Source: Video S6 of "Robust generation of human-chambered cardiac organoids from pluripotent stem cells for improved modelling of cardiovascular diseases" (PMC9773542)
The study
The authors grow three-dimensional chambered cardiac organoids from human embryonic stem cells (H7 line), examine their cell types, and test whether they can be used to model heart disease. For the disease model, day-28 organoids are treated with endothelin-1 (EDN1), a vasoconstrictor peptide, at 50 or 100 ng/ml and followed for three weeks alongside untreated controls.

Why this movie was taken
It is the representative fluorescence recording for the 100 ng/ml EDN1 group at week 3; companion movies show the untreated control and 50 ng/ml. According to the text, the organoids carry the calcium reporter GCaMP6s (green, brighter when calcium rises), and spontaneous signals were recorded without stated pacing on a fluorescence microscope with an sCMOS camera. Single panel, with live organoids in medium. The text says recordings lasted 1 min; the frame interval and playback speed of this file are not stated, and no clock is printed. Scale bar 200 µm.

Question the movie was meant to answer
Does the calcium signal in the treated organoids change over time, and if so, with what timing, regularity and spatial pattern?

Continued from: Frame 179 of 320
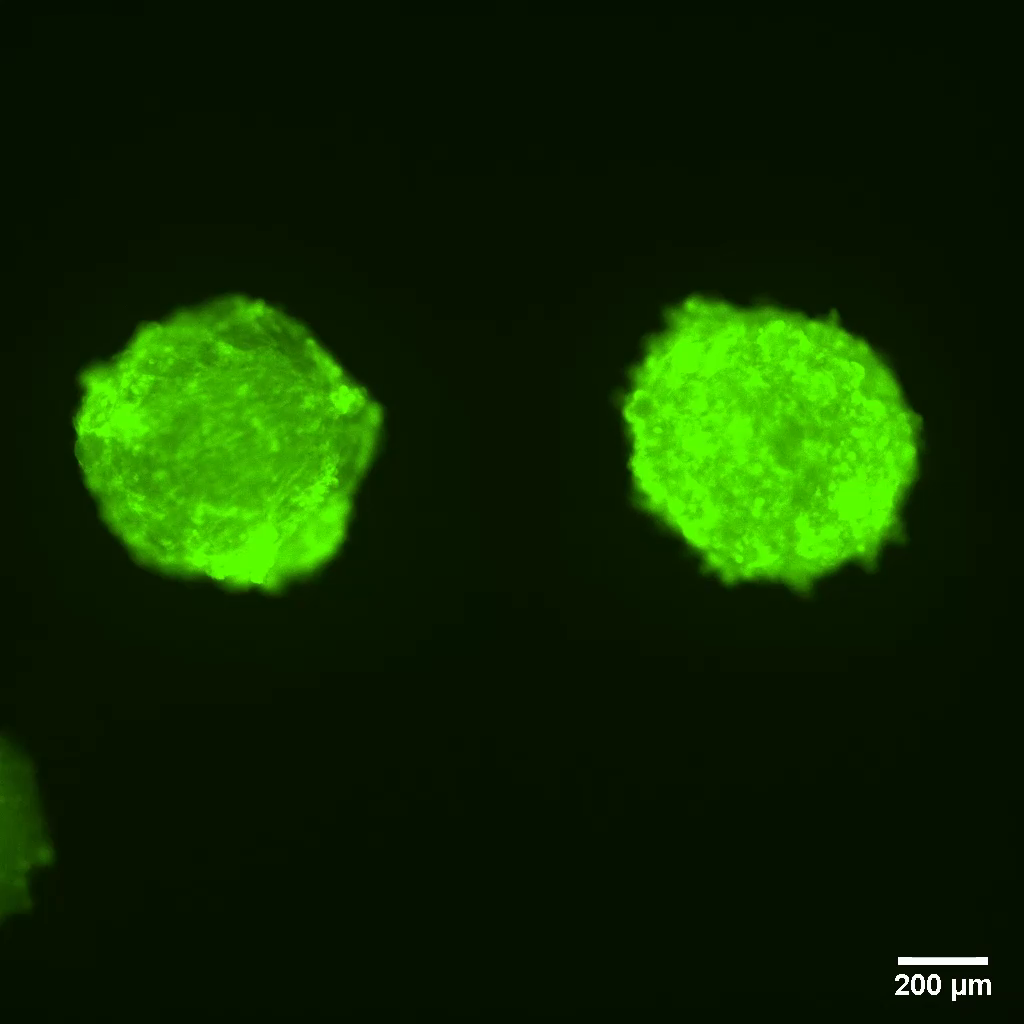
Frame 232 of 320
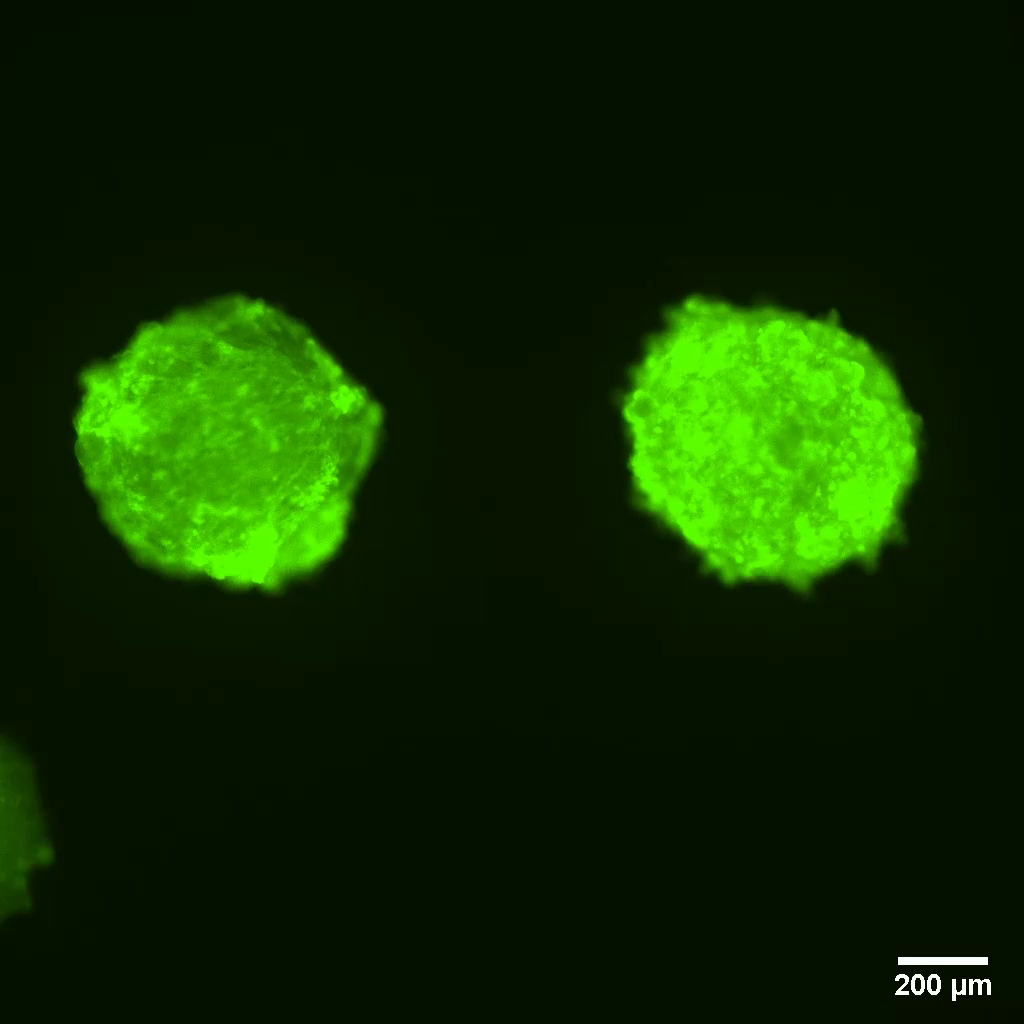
The right organoid still refills and releases its calcium stores at nearly the same pace, with no sign of fatigue. GCaMP6s declines from frame 214 to a floor at frame 224, rises steeply from 226 and peaks at 231. That peak follows those at frames 195 and 213 by the same 18 frames, so any rate drift is small.

The floor also resembles earlier ones, so calcium is not visibly building up: whatever enters and is released each beat is probably pumped back or expelled before the next. Uncalibrated GCaMP6s cannot show whether that level is normal. Surface clusters brighten together and shift by less than 1 µm in most places, about 2 µm at most, following the calcium rise. Any contraction is therefore weak, mechanically restrained or mostly out of this view, and the change in brightness may account for part of the apparent shift.

The left organoid fits 11 shallow beats into this stretch, at its own interval of about 4.7 frames, so the two are paced independently.

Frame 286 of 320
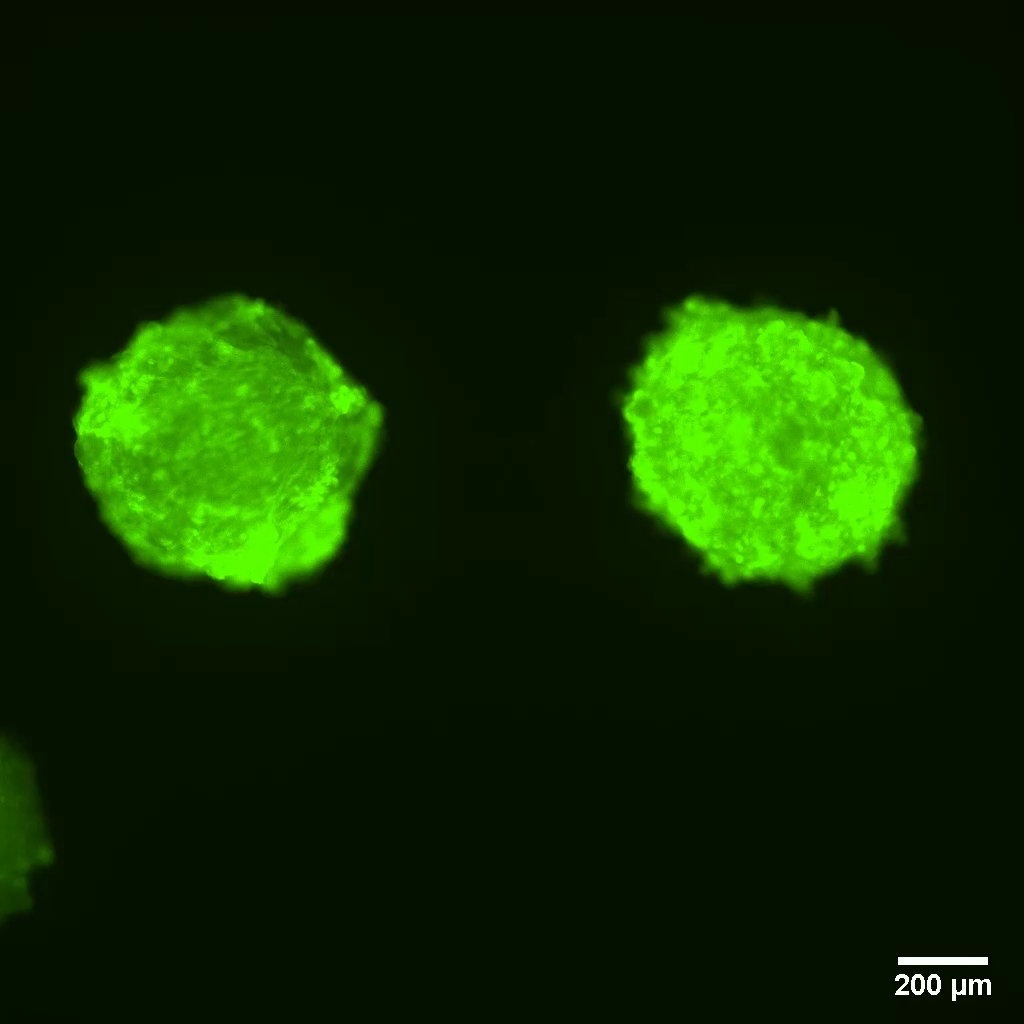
The right organoid's pacemaker is still triggering whole-tissue beats, though slightly more slowly than at the start. GCaMP6s falls from a high level at frame 268 to a floor at 278, then climbs to a peak at 285. Peaks at frames 249, 267 and 285 are 18 frames apart, where the first beats were about 17.5 apart.

The left organoid, with 12 more shallow beats, has slowed by a similar few percent, to about 4.7 frames per beat. Two independently paced tissues slowing together suggests a shared cause, such as medium cooling on the microscope stage, rather than failure of either pacemaker; a small change in the spacing of the recorded frames could do the same.

In the right organoid the fall takes about 11 frames and the rise 7, so calcium is rising for nearly 40% of each beat. That probably reflects prolonged entry and store release, slowed further by the reporter. EDN1 could contribute, but only the control can test that. The same clusters stay bright at the floor, and the peak matches earlier ones within saturation limits.

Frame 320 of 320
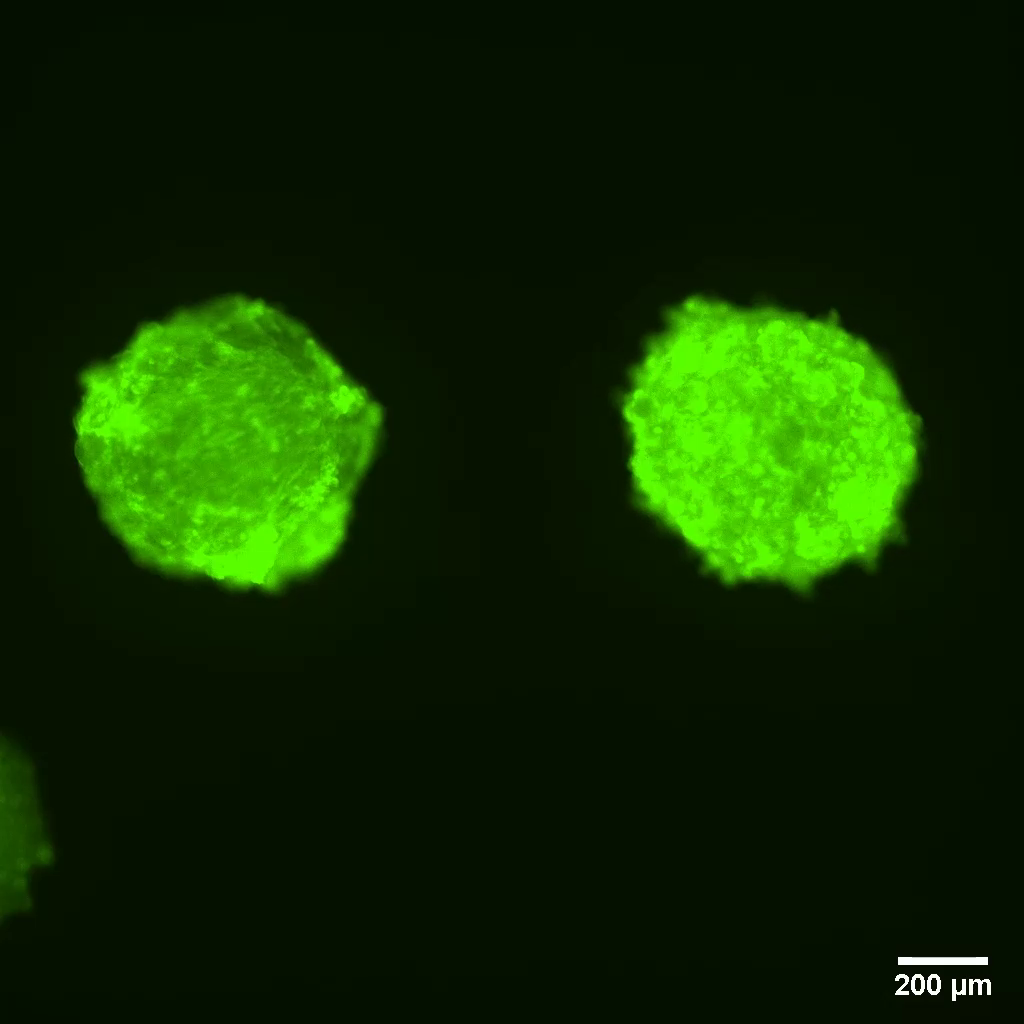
The right organoid ends the recording still paced by a stable, spontaneous rhythm. GCaMP6s peaks at frames 302-303, falls across the whole face to a floor at 314, then climbs back to about peak level by 320. With the peak at frame 285, this gives three neighbouring peaks about 18 frames apart. Their similarity, even in the less saturated tissue, strengthens the case against alternans: SERCA probably refills the stores enough for each next release.

From frame 13 to the end it fires 18 times at about 17.75 frames each, or 18 per minute if the file spans a minute. No cycle shows an extra beat, regional dropout or resolvable travelling front, consistent with strong gap-junction coupling.

The left organoid also ends the recording still beating, with seven more shallow cycles, making 69 in all, or about 69 per minute on the same assumption. The dim edge of the third shows no rhythm of its own, but too little of it is in view to call it silent. Rate and transient size therefore differ greatly between organoids sharing this treatment, and whether EDN1 caused either pattern cannot be decided without the controls.

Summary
Both whole organoids beat spontaneously, each to its own rhythm. In the right one a pacemaker-like focus probably triggers each beat, gap junctions spread it, L-type channels and ryanodine receptors fill the cytosol with calcium, and SERCA and the sodium-calcium exchanger clear it. GCaMP6s falls through frame 12, leaps at frames 13-14 and peaks at 19. It fires 18 times by frame 320, none skipped or extra, about 17.75 frames apart; if the file spans the stated minute, that is 3.3 s per beat, or 18 per minute. Each upstroke has an abrupt onset and a slower climb, about 7 frames (1.3 s) in all, and clearance takes about 11 frames (2 s), cut off by the next beat with no rest. Floors and peaks stay similar, so release and reuptake appear balanced, though saturation may hide small changes. The left organoid looks still by eye, but most of its tissue brightens and dims together by about 3%, 69 times, every 4.6 frames (0.87 s, about 69 per minute). The visible edge of the third shows no rhythm.

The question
Yes, in both whole organoids. The right organoid's calcium rises and falls regularly in large transients, with no pause or beat-to-beat alternation; frame 14 catches one rising, and frames 70, 232 and 320 catch matching high levels. The left organoid cycles nearly four times faster and far more shallowly. Both slow by about 3% over the recording, which suggests a shared cause such as cooling, or a change in frame spacing. Spatially, the right organoid fires as a unit: most of it starts rising within about 0.6 frame (0.1 s), with no resolvable wavefront. Absolute times depend on the assumed minute. In the companion movies, if sampled alike, the 50 ng/ml organoids beat every 18-19 frames and one control every 16, with rises of 6.5 and 5 frames against 6.6 here; the other two controls, which touch, beat less simply. The right organoid is thus close to both groups, and the left is the outlier, but a few organoids cannot show what EDN1 changed.

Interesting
First, neighbours under the same treatment differ in both rate and transient size. At a fast rate the slow reporter and unfinished clearance should flatten each transient, and high-affinity GCaMPs are known to distort timing (PMC5138832). Yet at the right organoid's decay speed the left should still swing several times more, so it may have smaller transients, or few reporting cardiomyocytes among other cells. The difference is certain, its cause is not; faster imaging, pacing both at one rate, caffeine-induced store release and troponin T staining would separate these.

Second, calcium in the right organoid keeps climbing for several frames after the abrupt onset. This could reflect a long action potential, slow inward spread in cells with few T-tubules, IP3-driven release under EDN1, or simply GCaMP6s kinetics. The control's transients also climb for several frames, so EDN1 is not needed for the shape. Voltage imaging and low-affinity calcium dyes, with IP3-receptor or endothelin-receptor blockers, would test it.

Third, the right organoid shows strong transients with shifts of only about 1-2 µm, and its surface is rough and clustered while the left shows elongated strands. Weak myofilament coupling, or stiff fibrotic tissue, is possible but speculative; one optical view could miss contraction. Brightfield motion tracking, force measurement and sarcomere and collagen staining would help.

